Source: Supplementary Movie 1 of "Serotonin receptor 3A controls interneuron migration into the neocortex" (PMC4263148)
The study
The authors ask whether signalling through the serotonin receptor 5-HT3A, an ion channel, plays any part in the migration of cortical interneurons that come from the caudal ganglionic eminence (CGE) of the mouse embryo. They use cultures, brain slices, grafts and receptor-knockout mice.

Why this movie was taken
It tests a 5-HT3A receptor agonist on dissociated cells. Cortex from E17.5 GAD65-GFP mouse embryos was microdissected, dissociated, plated on laminin and poly-D-lysine in serotonin-free medium, and filmed after one day in vitro. GFP (green) preferentially labels CGE-derived interneurons. Widefield time-lapse, 10x objective, 37 °C: a control period of 360 min, then 360 min with SR57227 (100 nM) added. Single panel; a printed label gives the condition and a clock gives the time. Numbered arrowheads (1 to 3) mark followed cells. The end image is a drawing of their tracks, white for control and red for agonist. The frame interval is not stated. Scale bar 10 µm.

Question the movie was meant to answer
Does the migration of these interneurons differ between the control period and the agonist period, and if so, how?

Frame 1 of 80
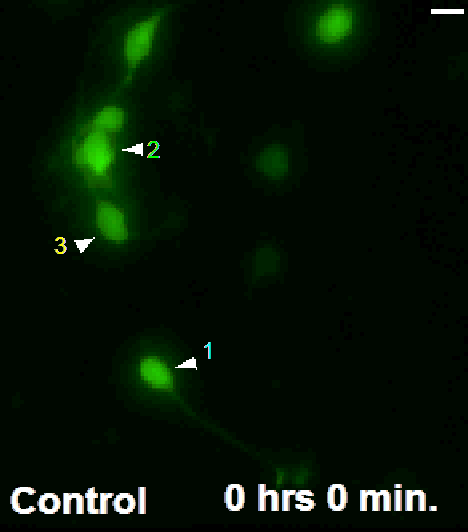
These are young cortical interneurons, taken from the embryo while many would still have been migrating and now settled for a day on laminin, without the tissue's guidance cues. GFP driven from the GAD65 gene marks GABAergic cells, preferentially those from the CGE. In other work, such interneurons move in steps: a leading process explores and adheres, then microtubule motors and actomyosin contraction bring the nucleus and soma forward. The 5-HT3A receptor is a serotonin-gated cation channel. Opening it should depolarise the cell and may raise calcium, which could act on this machinery. Because the medium lacks serotonin, the receptors should be largely idle now, so each cell's control period provides its own baseline before SR57227 opens them.

At time zero the cells are at different degrees of polarisation. Cell 1 has an oval soma and one thin process about 40 µm long, ending near a small bright expansion that is probably its growth cone. The unnumbered cell above cell 2 is spindle-shaped, with processes at both poles. Cell 2 is pressed against a neighbour, where adhesion might hold it back, and cell 3 is elongated beside them without a clear process. The shapes suggest a capacity to migrate; one frame cannot show whether any cell is moving.

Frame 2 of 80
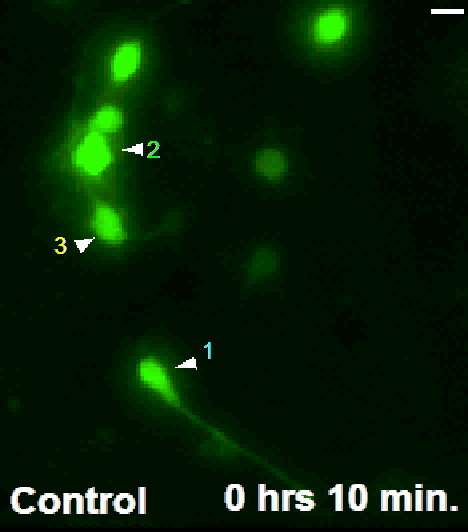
The unnumbered cell above cell 2 has taken a migratory step: its soma moved about 7 µm in 10 minutes toward cell 2, in the direction of its lower process. The process at its opposite pole is now barely visible, so that pole probably retracted as the rear came forward. Such a jump fits nucleokinesis, with motors pulling the nucleus along microtubules and actomyosin pushing from behind, though neither is labelled here. The cell moves without agonist, so opening 5-HT3A is not required for this step.

Cell 1's soma has hardly advanced, but its front now tapers into a thickened process base. In other interneurons, cytoplasm swells ahead of the nucleus before a step, so cell 1 may be preparing one. Cells 2 and 3 stay in place. Cell 3 probably has a faint side process after all, which I missed earlier. All cells brightened together, which suggests changed exposure rather than GFP expression.

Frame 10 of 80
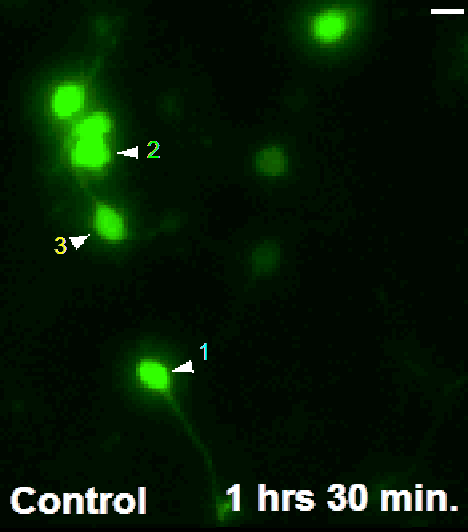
Without agonist, the cells already migrate in bursts. The unnumbered cell crept for most of the interval, then its soma jumped about 13 µm in the 20 minutes after 1 h and stopped, rounding up beside cell 2's neighbour. Alternating pauses and jumps fit nucleokinesis; contact may have halted it. A process again reaches back from its rear, so either the earlier one persisted too faintly to see or the cell regrew one.

Cell 1 repeatedly probes the substrate without advancing. Its process shortened, nearly doubled in length to about 70 µm between 40 and 50 minutes, shortened again, and now re-extends in a new direction with a flared growth cone. The front swelling came and went while the soma stayed put, so my suggestion that a step was imminent was not borne out. Probably its adhesions fail to hold, or the rear does not release.

Cell 2's neighbour has pressed closer to it, while cells 2 and 3 hardly move, so baseline motility varies between cells.

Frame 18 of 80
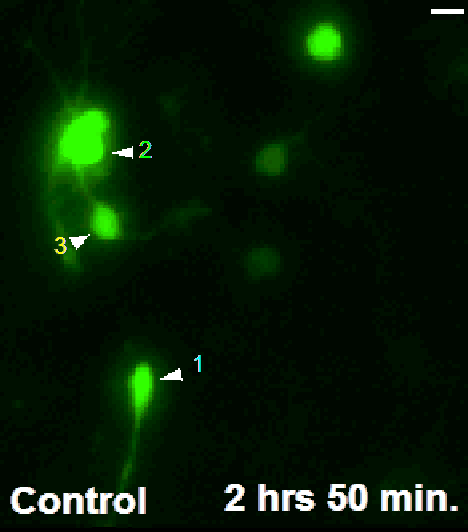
Still without agonist, the cells keep rebuilding their leading processes, and the soma moves only sometimes. Cell 1 withdrew its long process by 2 h and replaced it with one aimed in a different direction. Its soma then stretched into a teardrop along the new process and advanced about 5 µm, so this front is probably holding well enough to bear traction. The bright cell near the top edge swapped a process at one pole for a branched one at the other within 10 minutes, shifted slightly that way, then rounded up: polarity here is easily reversed.

The unnumbered cell resumed moving, mostly between 2 h and 2 h 20, and its soma merged with the outline of cell 2's cluster; contact therefore paused it at most. A faint process now reaches from the cluster past cell 3, probably this cell's leading process, though its owner cannot be resolved. Cell 3 extended its side process by about 10 µm in the last 10 minutes, but its soma stayed put.

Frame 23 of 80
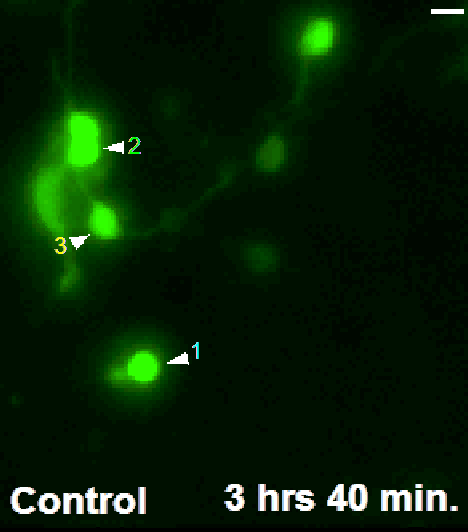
Still in serotonin-free medium, cell 1 loses the front it had just built. Within 10 minutes most of its process withdrew and the soma rounded up and recoiled about 5 µm, erasing its earlier advance. Such a recoil fits a tensed cell whose front adhesions gave way, so the hold I inferred was only temporary. By 3 h a short, broad protrusion pointed sideways, but it never lengthened much or pulled the soma.

One cell escaped the cluster beside cell 2. Its soma bulged from the edge by 3 h 20, then slid out about 13 µm in 10 minutes, bending as it passed cell 3. It lies in line with the process reaching past cell 3, which supports that process being its leader. It may be the unnumbered cell, but identity was lost in the merge. Contact clearly does not trap these cells.

Cell 3 lengthened its side process to about 38 µm without moving its soma, so outgrowth and somal movement are separable.

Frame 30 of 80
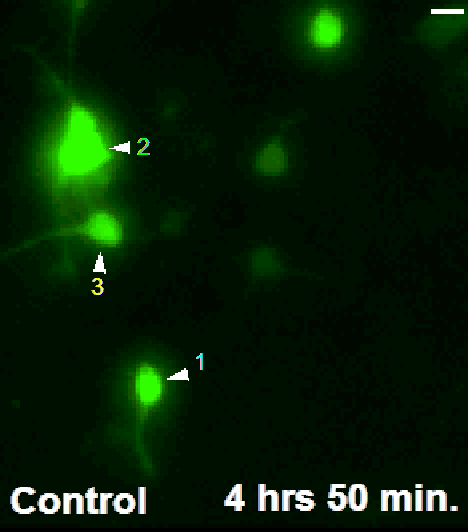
Still without agonist, the cells here redirect their polarity far more often than they travel. The escaped cell extended its lower process by about 30 µm, mostly between 4 h 20 and 4 h 30, yet its soma withdrew toward cell 2 in the opposite direction and merged with the cluster again as that process collapsed. Attachment to neighbours, or traction from its opposite pole, probably beat the long front. A new process leaving the cluster's far side from 4 h 30 fits a reversal, though its owner is unresolved. My claim that contact does not trap these cells was too strong: escape can be temporary.

Cell 3 shortened its long process by 4 h 40. By 4 h 50 it had lost it and carried one at least 28 µm long at the opposite pole, with its soma nearly in place. Such speed suggests existing cytoskeleton and membrane were redeployed.

Cell 1 replaced its stubby protrusion with a branched process, then resolved it to one, and its soma elongated and advanced about 5 µm along it between 4 h 30 and 4 h 50.

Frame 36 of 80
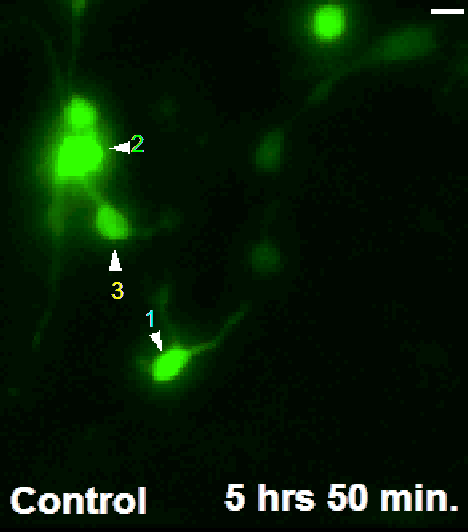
Cell 1 makes its clearest baseline step, taking its soma about 9 µm from its starting point over the hour, without agonist. It shed its old leading process by 5 h 10 and already carried a new one, about 25 µm long with a growth cone, on nearly the opposite side; in the same 10 minutes its soma shifted about 4 µm. It then stayed put while the process lengthened, and between 5 h 20 and 5 h 40 stretched into a teardrop and advanced about 6 µm as the front reached about 35 µm. This second move fits a front that holds before the nucleus is pulled forward; the first came with the polarity switch itself, so letting go of the old front may have contributed. By 5 h 50 the process has shortened and a second one has sprouted, so direction may again be unsettled.

Cell 3 lost its new long process within 10 minutes and barely moved. The cluster's lower process gained about 20 µm by 5 h 40, then partly withdrew. The cluster's upper soma now rounds away from cell 2, compatible with the suspected reversal. A dim neighbour also advanced about 12 µm along a long process, so baseline motility is substantial.

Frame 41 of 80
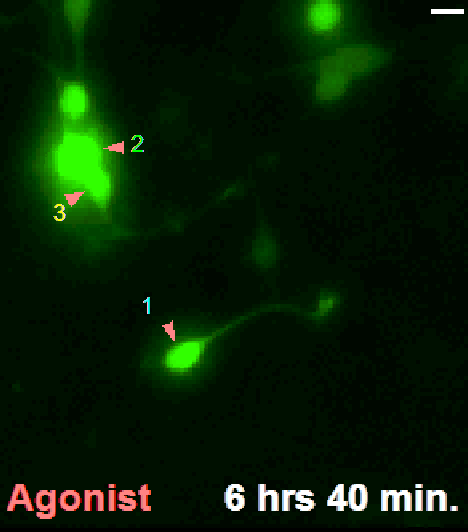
SR57227 is now present from 6 h 10, and cell 3 makes its first clear migratory step in this movie. Its soma advanced about 12 µm toward cell 2, nearly all of it between 6 h 20 and 6 h 40, along the short link already joining it to the cluster. Meanwhile a faint process, probably cell 3's, lengthened from its opposite pole, so here the soma moved away from its longer process. If 5-HT3A channels opened, depolarisation or calcium entry could have promoted contraction, but this jump is no larger than control jumps, and wash-in itself might disturb cells.

Cell 1 lost its second sprout by 6 h and committed to one front, which began lengthening before agonist. It reached about 50 µm, shortened, then regrew as the soma wavered forward about 5 µm overall.

Cell 2 stayed put. The upper soma moved about 5 µm away from it, supporting a reversal. A dim round cell made the largest move: between 6 h 10 and 6 h 20 it jumped about 25 µm along the long process joining it to a dim neighbour and stopped beside that cell. Either recoil of a taut process or a nucleokinetic step along it would fit, and it came within 10 minutes of the first agonist frame, so its cause is open.

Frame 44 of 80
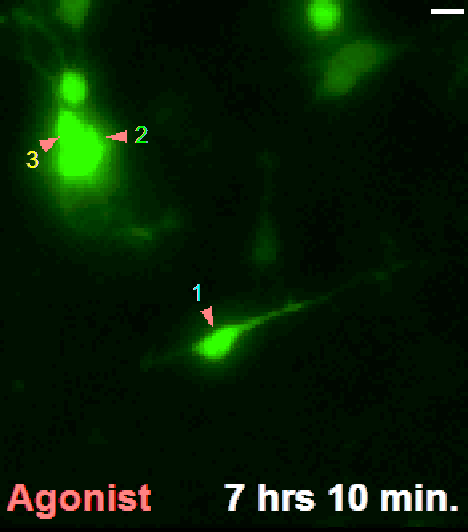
With SR57227 present, cell 1 now moves persistently: its soma advanced about 11 µm in 30 minutes, speeding up from about 3 to about 4.5 µm every 10 minutes, without recoil. Its fastest control steps were nearly as quick, up to about 4 µm in 10 minutes, but they came singly or as a pair, so the new feature is persistence more than speed. Its front still explores: a straight extension grew past the old growth cone, the tip then bent sideways, and a straight process nearly 60 µm long was back by 7 h 10. A thin trailing process has stretched to about 15 µm, its end near the soma's former rear, so the back probably still adheres while the soma is pulled forward. Calcium entry or depolarisation through 5-HT3A could sustain this traction, but cell 1 had chosen this direction before agonist.

Cell 3 continued into the cluster and, by the arrowhead, emerged on its far side, some 18 µm on. The lower lobe vanished before an upper one appeared, which fits, though overlapping outlines leave identity uncertain. The faint process behind it withdrew about 20 µm, as a trailing process would. The upper soma crept another 4 µm away.

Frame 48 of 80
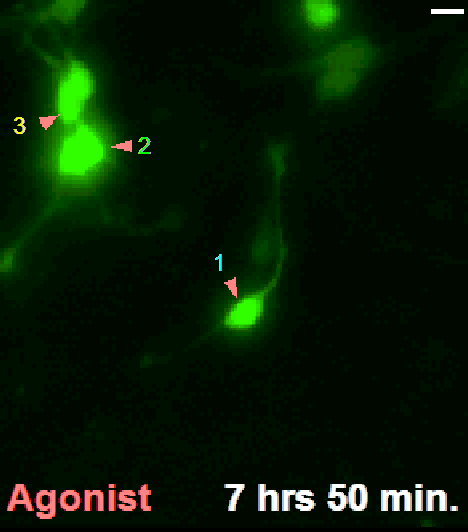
Cell 1 keeps travelling in agonist, but in steps: its run continues with a step of about 6 µm by 7 h 20, then it rounds up and slips back about 3 µm by 7 h 40 while its process is re-aimed, then jumps about 7 µm between 7 h 40 and 7 h 50. The steady run I described earlier therefore ended at 7 h 20. During the pause, the straight front shortened and a sideways branch took over, carrying a broad growth cone; the slip probably reflects grip lost at the old front. By 7 h 50 the new process reaches about 50 µm, past the dim neighbour and close to its process, which may guide it. The soma turns along it, so the cell now steers while keeping most of its advance. Its trailing tip stays in place and the process behind stretches to about 25 µm, indicating firm rear adhesion.

Cell 3 has separated from cell 2 and joined the upper soma, supporting its passage through the cluster, then slips back slightly. Cell 2, probably, extends a process of about 30 µm while its soma barely moves. Agonist-driven calcium entry could support this activity, but it remains unmeasured.

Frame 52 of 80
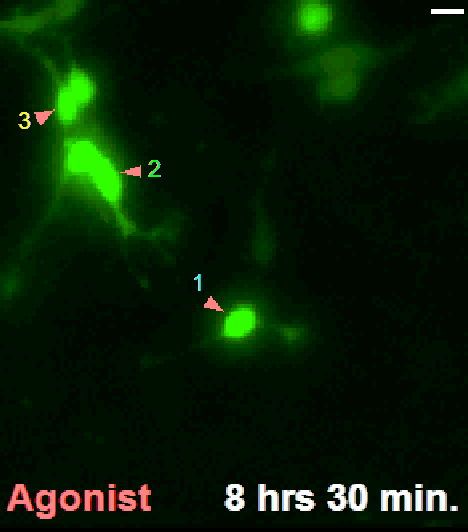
Cell 2 makes its first clear migratory step, while cell 1 loses its hold. Cell 2's side bulged slightly at 8 h 10, then carried a straight process about 45 µm long by 8 h 20. Within another 10 minutes its soma stretched into it, advancing about 8 µm as the front branched. A rounder lobe stays behind, so a second cell may lie there, and the faint process I assigned to cell 2 may be that cell's. The sequence fits a front gaining traction before the nucleus follows. Agonist could promote this, though the same order occurred in control.

Cell 1 first advanced about 5 µm as its long front collapsed, then recoiled about 9 µm between 8 h 10 and 8 h 30. Its trailing tip never moved, so a taut, anchored rear probably pulled it back while a new front, now about 15 µm long, formed sideways. My claim that it steers while keeping most of its advance no longer holds: agonist does not prevent recoil. Cell 3 stays beside the upper soma.

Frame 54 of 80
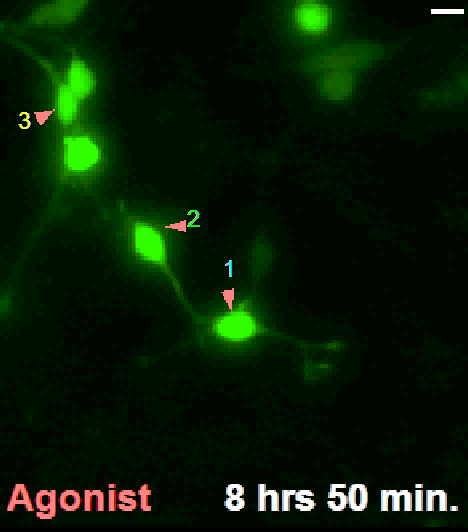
Cell 2 leaves its cluster in the largest step so far, and this time the order of nucleokinesis is visible. By 8 h 40 its front had lengthened by about 20 µm to reach cell 1, and a swelling had formed in it some 20 µm ahead of a nearly stationary soma. By 8 h 50 the soma had jumped about 21 µm to where that swelling lay. In other interneurons such swellings hold the centrosome and Golgi, toward which motors pull the nucleus while the rear contracts. Agonist-driven calcium entry could strengthen that contraction; the control jumps followed here were smaller, but this is one event.

A rounded soma stays behind, confirming a second cell in cell 2's cluster. Only a short stub trails cell 2, so its rear released readily.

Cell 1 stays anchored by its trailing tip, while its new front grows to about 25 µm and forks; its soma elongates along it without advancing. Cell 3 stays in place.

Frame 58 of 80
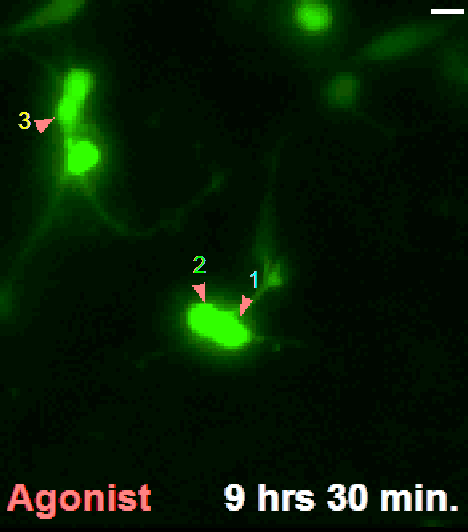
Cell 2 completes a second large step and docks against cell 1. Its soma moved about 2 µm by 9 h, 8 µm by 9 h 10, 14 µm by 9 h 20, then only 4 µm as the two somata merged in outline. Beforehand, its front slid along cell 1 and emerged beyond it with a swollen tip, so cell 1 serves as a foothold rather than a barrier to the process. By 9 h 30 a growth cone nears the dim neighbour, probably on this same process. The roughly 28 µm gained in 40 minutes exceeds any control run followed here, consistent with agonist-enhanced traction, though adhesion to cell 1 could also have pulled cell 2 in.

Cell 1 remains anchored. Its front reached nearly 50 µm by 9 h, withdrew, branched briefly and was mostly lost: exploration without travel.

The cell left in the cluster sends out a curved process of about 50 µm while its soma stays put. Cell 3 also stays in place.

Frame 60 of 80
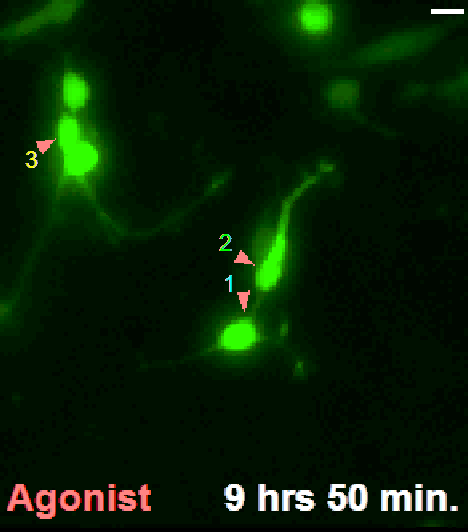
Cell 2 passes cell 1 and makes its longest step yet, about 26 µm in 20 minutes. Its front advanced about 11 µm by 9 h 40 while its rear stayed against cell 1. In the next 10 minutes its soma broke away, stretched into a teardrop and made most of the step, as its growth cone advanced another 26 µm or so. That order again fits nucleokinesis, with the nucleus pulled toward a front that holds. The soma left behind still lies on cell 1's old anchored process, which supports the identities. Contact was therefore only a pause, and adhesion to cell 1 cannot explain this step. The front follows the dim neighbour, then veers off its process, so that cell may guide it only briefly. Three large steps in about 70 minutes fit agonist-enhanced migration, though calcium is unmeasured.

The response is uneven: cell 1 stays anchored with only small side sprouts, and cell 3 slips back about 7 µm against the cell left in the cluster.

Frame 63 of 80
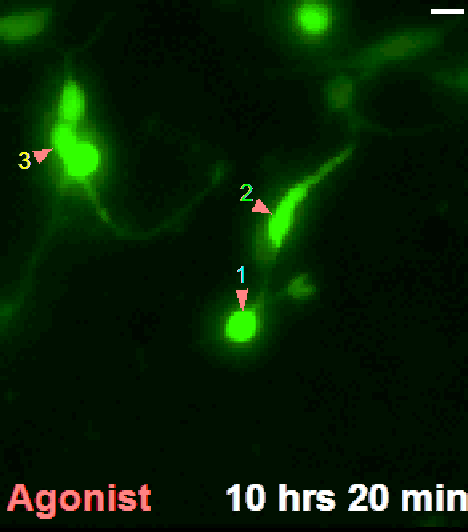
Cell 1 finally lets go of its old rear, as cell 2 finishes another step and pauses. The trailing process that had tethered cell 1 was still attached at 10 h, had shrunk to a remnant by 10 h 10, and is gone now. As it released, the side sprouts withdrew and the soma shifted about 3 µm toward a newly flared growth cone, probably its own although cell 2's rear lies close. This supports rear adhesion as what held cell 1 back; agonist may have promoted the release, but it came hours after addition.

Cell 2's soma advanced another 13 µm or so by 10 h, passing the dim neighbour, while its front touched the process of a dim round cell ahead. The front then withdrew about 9 µm, and the soma slipped back 2–3 µm before regaining this. Loss of front grip probably caused the slip, so travel in agonist remains stepwise.

Cell 3 stays put, while the upper soma elongates and shows a thin process pointing away from it.

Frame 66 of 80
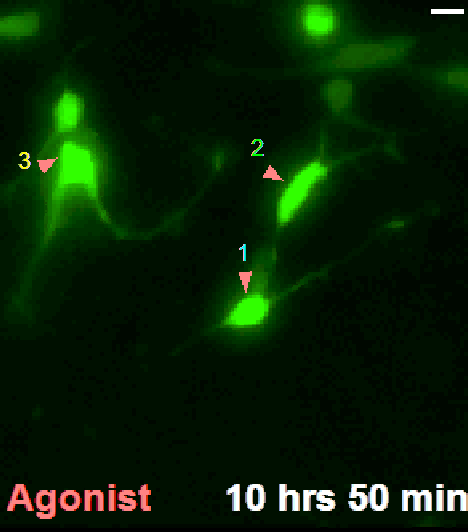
Freed of its old rear, cell 1 now has a front that holds. The flared growth cone advanced about 4 µm by 10 h 30, then 11 and 20 µm over the next two intervals, and the thin shaft behind it joins cell 1, confirming ownership. The soma followed by only about 5 µm, mostly after 10 h 30, and then tapered behind as a thin process appeared at its opposite pole. Such tapering suggests tension from the front against renewed rear adhesion.

Cell 2 advanced about 9 µm, mostly by 10 h 40, then nearly stopped as its front reorganised. A new branch toward the dim round cell dominated at 10 h 40 but had thinned by 10 h 50, when the other branch had regrown to about 20 µm. Competing fronts probably divide its traction. As cell 2 leaves, the dim neighbour is seen stretched between cell 2's rear and cell 1, its body sliding toward cell 1.

Cell 3 slipped back into the outline of the cell left in the cluster, as a process below thickened. Agonist clearly does not make every cell travel.

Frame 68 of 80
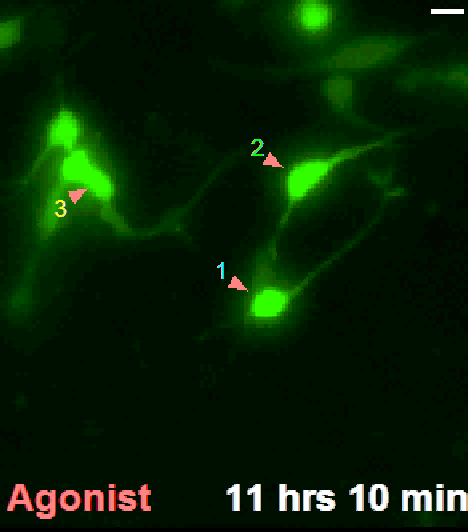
Cell 2 settles its competing fronts, and its soma starts forward again. By 11 h one stout process, reaching past the dim round cell, has replaced the two branches. The soma tapers into it and advances about 4 µm, while a thin process stretches behind to the dim neighbour, which now lies pressed against cell 1. Traction is probably now focused on one front, but the rear still holds.

Cell 1 advances about 5 µm by 11 h, then about 2 µm more, its tapered rear pulling in as the soma rounds. Its growth cone meanwhile turns toward cell 2's front, bending the process without clearly lengthening it. Agonist may support this traction, but cell 2's track could equally guide the turn.

In the cluster, a soma bulges about 6 µm along the base of the curved process between 11 h and 11 h 10, after that process had lengthened and branched. The arrowhead calls this cell 3, yet I assigned the process to its neighbour; with their outlines merged, either could be moving. The upper soma slides about 6 µm back against them.

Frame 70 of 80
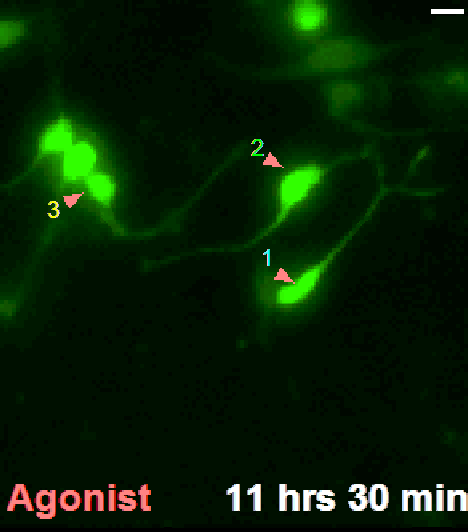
Cell 1's new front now bears traction, while cell 2 appears to be reversing polarity. Cell 1 moved only about 2 µm by 11 h 20, as its shaft straightened and thickened. By 11 h 30 its soma had stretched into a teardrop and advanced about 9 µm, leaving the dim neighbour at its rear; the faint rear processes were gone, and its growth cone had split into diverging branches. Stepping after the front holds and the rear releases again fits nucleokinesis, with fork choice still open.

Cell 2's front did not hold as I suggested: it thinned and withdrew, and the soma slipped back about 3 µm. The process behind it swung away from the dim neighbour and cell 1 and lengthened from about 20 to nearly 50 µm within the last 10 minutes, toward the cluster. Agonist evidently does not fix direction.

The soma marked 3 rounds up distinctly at the base of the curved process, so it probably owns it; either my earlier assignment was wrong or identities switched during overlap.

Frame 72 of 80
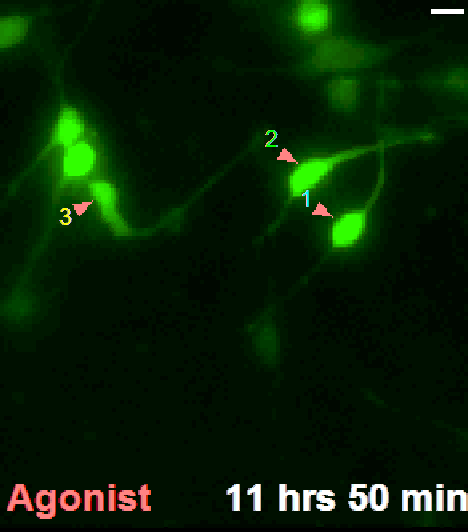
Cell 1 makes its longest step here, and cell 2 abandons its apparent reversal. Cell 1's soma moved about 13 µm by 11 h 40 and another 11 µm by 11 h 50, as its front shortened and thickened, then it rounded up. Its sideways branches withdrew, leaving a front that crosses cell 2's process and faintly continues beyond, so traction probably settled on one branch. Part of the earlier fork may have been cell 2's, since the two overlap. The dim body uncovered behind cell 1 is almost certainly the dim neighbour: its old place is now empty, and by 11 h 40 it lies well past where cell 1 had been, so it slid by in the opposite direction. Neighbours in the same agonist bath can therefore travel opposite ways. A thin process joins it to cell 1's rear, owner unclear.

Cell 2's long rear process lost about 30 µm within 10 minutes, and a stout front about 35 µm long replaced the thin one; its soma advanced about 4 µm. My reversal reading was wrong.

Cell 3's outline stretches into the base of the curved process, supporting its ownership, but its soma stays in place. Cell 1's run fits agonist-enhanced motility, but comes over five hours after addition and is not shared equally.

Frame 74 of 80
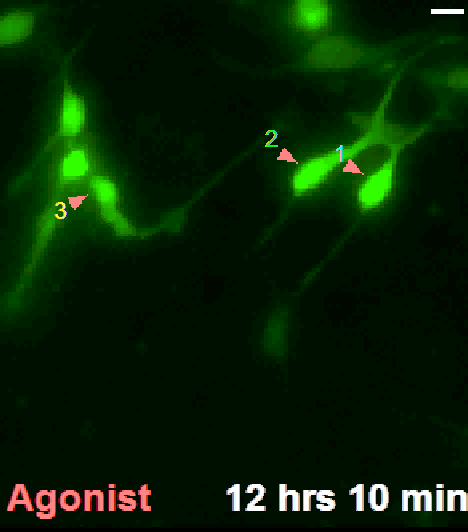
Cell 1 continues forward without recoil, while cell 2 rebuilds its front but hardly moves its soma. Cell 1 advanced about 10 µm by 12 h and another 6 µm by 12 h 10, its soma tapering into a shortening, thickening front. The thin process between its rear and the dim neighbour lengthened as they separated. If it is cell 1's trailing process, the front out-pulls or feeds out the rear rather than waiting for release; if it is the dim neighbour's, cell 1's own rear is already free. Together with its steps since 11 h 20, this makes cell 1's longest forward run here, about 48 µm in 50 minutes, consistent with agonist-enhanced traction.

Cell 2's front thickened as a new branch extended well beyond where it meets cell 1's front. The two may have exchanged directions at this crossing, but ownership is unclear. A broad, faint expansion appeared there as the nearby dim round cell left its place; it may be that cell, moved by its own motility or by pulling, or merged growth cones.

Cell 3's soma still does not move. The upper soma moved about 4 µm away from the cluster, while a process below it thickened.

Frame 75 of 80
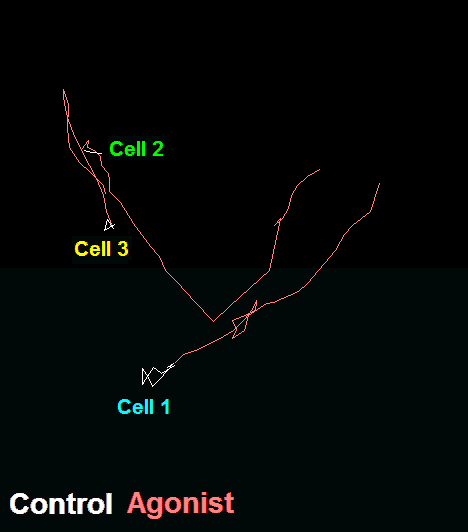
Over the whole experiment, the followed interneurons go from probing in place to travelling, as the drawn tracks confirm. In control, each soma wandered within roughly 3–12 µm. In SR57227, cell 1 ended about 83 µm from where its agonist track began and cell 2 about 70 µm, both in long runs with reversals; cell 1's drawn path grows from about 37 µm in control to about 124 µm. Cell 3 went about 45 µm out and returned, ending only about 10 µm away, so agonist raised distance travelled more than it fixed direction.

This fits 5-HT3A opening that helps fronts hold and pull the soma, perhaps through calcium. Such receptors desensitise in other work, so effects lasting hours probably need downstream signalling or residual channel activity.

I called cell 3 stationary too often by this tracking, though its return leg may include an identity switch in the cluster.

Three cells, with control always first and no vehicle period, cannot exclude maturation in culture, and an untracked cell moved well without agonist.

